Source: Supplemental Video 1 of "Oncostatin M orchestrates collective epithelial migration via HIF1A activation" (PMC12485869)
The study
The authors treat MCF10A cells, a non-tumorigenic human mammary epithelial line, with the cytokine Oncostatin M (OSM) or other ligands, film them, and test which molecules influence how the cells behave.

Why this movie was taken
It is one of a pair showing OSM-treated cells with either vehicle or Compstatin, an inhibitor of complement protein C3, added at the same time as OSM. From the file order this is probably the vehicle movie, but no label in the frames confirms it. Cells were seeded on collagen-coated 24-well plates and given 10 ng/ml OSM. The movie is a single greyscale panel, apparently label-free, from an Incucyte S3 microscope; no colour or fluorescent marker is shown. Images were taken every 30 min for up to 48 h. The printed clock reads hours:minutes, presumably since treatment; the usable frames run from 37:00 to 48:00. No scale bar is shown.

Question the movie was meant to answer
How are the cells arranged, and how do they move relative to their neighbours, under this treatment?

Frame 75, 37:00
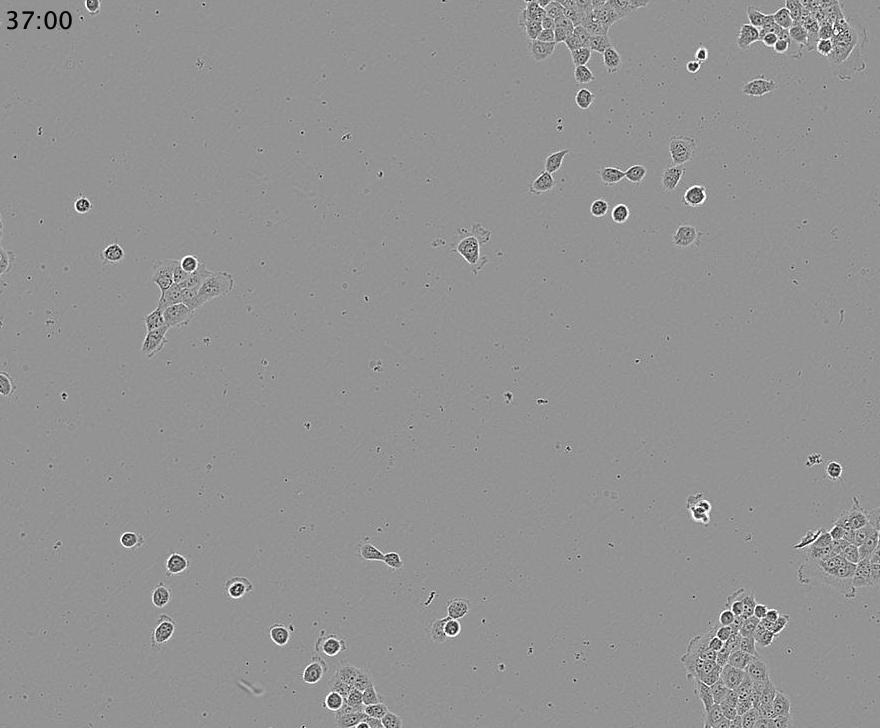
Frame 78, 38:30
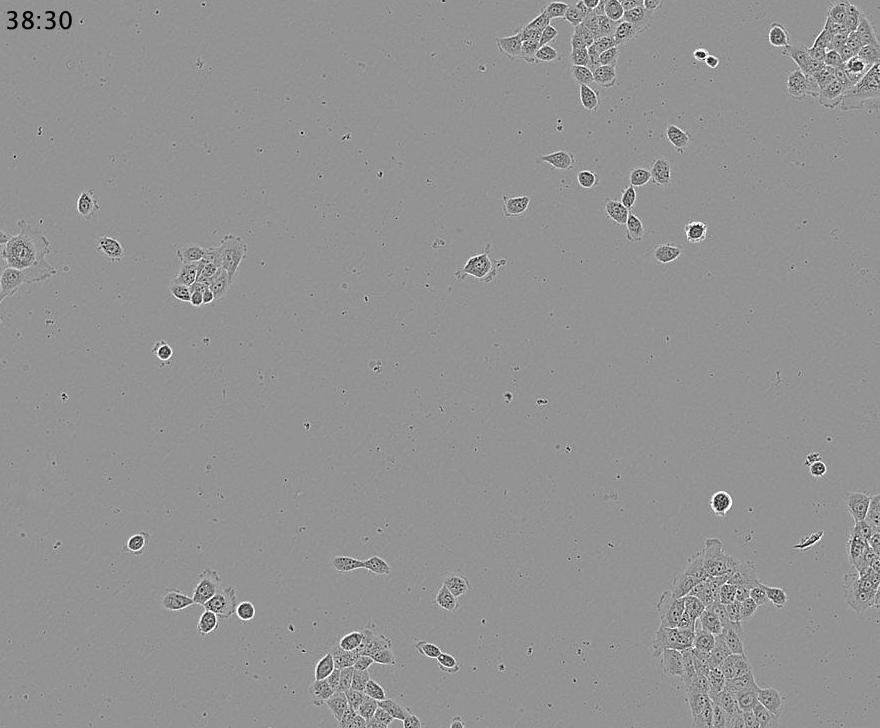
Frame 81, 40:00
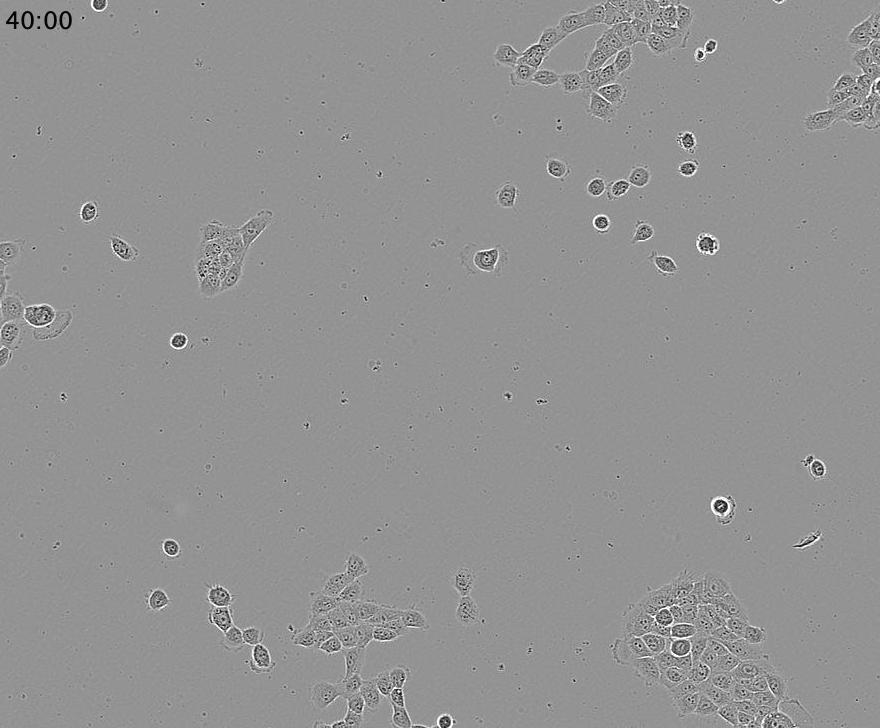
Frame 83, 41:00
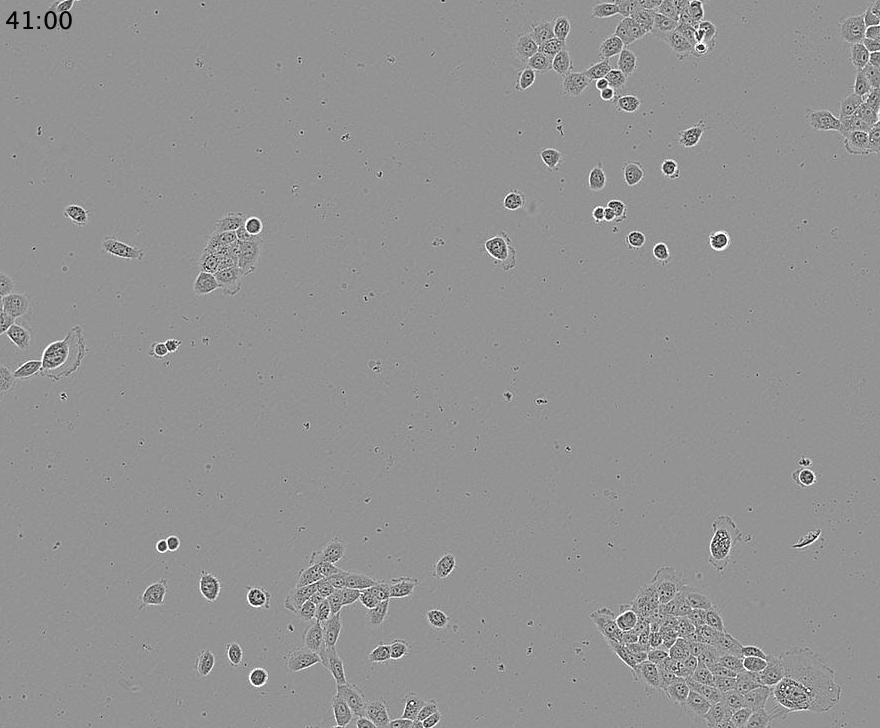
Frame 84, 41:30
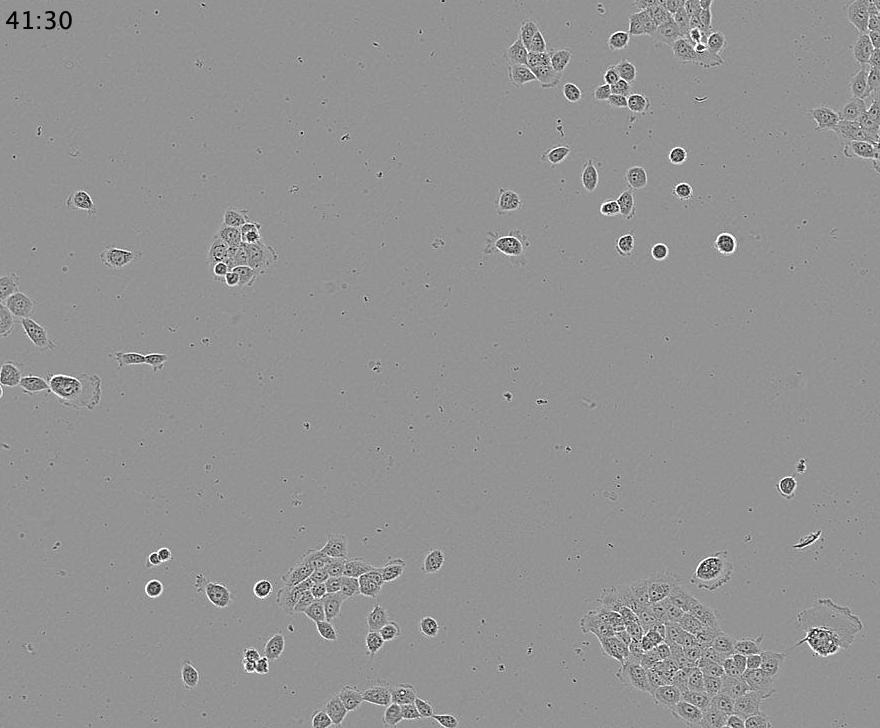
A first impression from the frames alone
Scattered cells stay together as a loose cohort although their contacts keep breaking. Seen: upper-right cells break and remake contacts within single 30-min intervals for 11 h, yet they remain in one patch. The wide bare collagen below them is hardly entered, apart from a slow downward spread of the lowest cells and the later arrival of the giant cell from elsewhere. No stable junction network is visible that could hold them. Inference: either their crawling has very low persistence, or something beyond direct contact keeps them together, such as a self-secreted attractant, deposited matrix, or collagen strained by neighbours. A secreted factor is of interest because the study tests C3, but nothing here points to C3 specifically.

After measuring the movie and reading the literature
Scattered cells linger because they wander aimlessly
A loose group of mammary cells stays in roughly one patch for 11 hours although its contacts keep breaking, and the cells that could be followed spread about as far as independently wandering cells would, with no detectable pull toward neighbours.

What could not be tested comes first: there is one patch, no labelled treatment, no perturbation, and the companion movie has no scattered group to repeat it in. The cause is inferred from motion.

In the upper right, scattered MCF10A cells meet and part within half-hour intervals yet occupy about the same patch from 37 to 48 h. Linking was mostly correct on inspection; up to 71 of 116 followed contact pairs were gone by the next frame, an upper bound. But the group is not a fixed cohort. Small objects in the box rise from 14 at frame 75 to 26 at frame 97 as cells divide and the cluster above breaks up, and the seven cells followed throughout moved apart, from 121 to 168 px rms pair distance.

Nothing beyond wandering is needed to explain this. Successive steps are essentially uncorrelated (0.015, CI -0.08 to 0.12). Eleven long tracks moved 1.04 times the squared distance expected of random directions, five of eleven above expectation. Independent walking predicts a final spread of 153 px (110-193) for the seven cells, matching the observed 168. A 2 px pull per step predicts 105 (67-145) and is rejected, though only at p=0.04 if one far wanderer is removed; a 1 px pull is not excluded. Simulated walkers also reproduce the slow front. Drift toward neighbours within 100 px was -0.19 px per step (CI -1.33 to 1.04), and edge cells did not turn back significantly.

Some measurements go the other way. Correlation is slightly positive at two steps and slightly negative at five, and squared displacement over all tracks bends down, although hardly in the long tracks. Mild confinement is therefore not ruled out.

The paper scores clustering, Brownian-like motility and alignment; Fig 4H-I plots the Compstatin experiment and Fig 3A shows scattered cells after HIF1A knockdown. I found no persistence or neighbour-bias test. On clustering this movie resembles the inhibitor condition, on motility the vehicle, so nothing here should be attributed to C3. MCF10A-derived cells were already reported to have persistence near 10 min, which predicts this behaviour. C3a co-attraction is known in neural crest; its signature is not detected here.

Conclusion: real but ordinary. Low persistence, the reader's first alternative, suffices for this patch; the second, a long-range hold, is unnecessary.

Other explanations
1. Co-attraction by a secreted cue, strong enough to hold the patch: about 5%. For the 7 fully tracked cells a 2 px/step pull to their centroid predicts final spread 105 px (67-145) against 168 observed (p=0.001); without the wanderer p=0.04; 4 px p<=0.001. A 1 px pull is p=0.02 with the wanderer but p=0.22 without, so it is not excluded. The local-drift test alone excludes 4 px but not 2 px.
2. Deposited matrix or strained collagen confining cells: about 7%. The downward MSD over all tracks and the negative five-step correlation fit it; the nearly flat long-track MSD, the spread and the lack of edge turning do not. Matrix was not imaged.
3. Persistent walkers held by a signal: about 1%. Persistence 0.5-0.8 would read 0.43-0.72 in the tracker; the measured upper limit is 0.12.
4. Direct adhesion: about 2%. Contacts turn over, and neighbours 25-45 px apart separate at -1.75 px/step (-3.15 to -0.44, n=190 steps); for singles alone this is -0.91 with CI including 0, and simulated crowding gives -1.6.

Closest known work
Nearest: PMC2835765 (opened passages). Single MCF10A-derived cells on plastic walk randomly, fitted persistence about 10 min, eventually normal diffusion. Same: undirected walking expected to look nearly memoryless at 30-min sampling. Differs: plastic, 30-s sampling, no OSM. What is left as new: only that this holds for one scattered patch in an OSM-series movie.
PMC3272547 (opened passages): neural crest held together by C3a co-attraction, lone cells turning toward a nearby cluster; no such bias is detected here.
PMC12496203 (opened passages): OSM clusters MCF10A; no scattered-cohort analysis in the passages read.
PMC10896796 (search abstract only): random walk model with co-attraction.

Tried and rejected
Neighbour attraction in distance bins, by local mean at 60-200 px, on unambiguous links, on singles, over frames 63-97, and whole field: no significant positive bias in any. Edge turning: none significant. Confinement from MSD: seen over all tracks, nearly absent in the long tracks; the difference may be track selection but this is not proven. Cohort Rg against simulation: dropped because the observed set includes newcomers and a bottom cell; replaced by spread of the same 7 cells. Whole-field neighbour distance: dropped because clusters are under-segmented. C3 involvement: not testable.

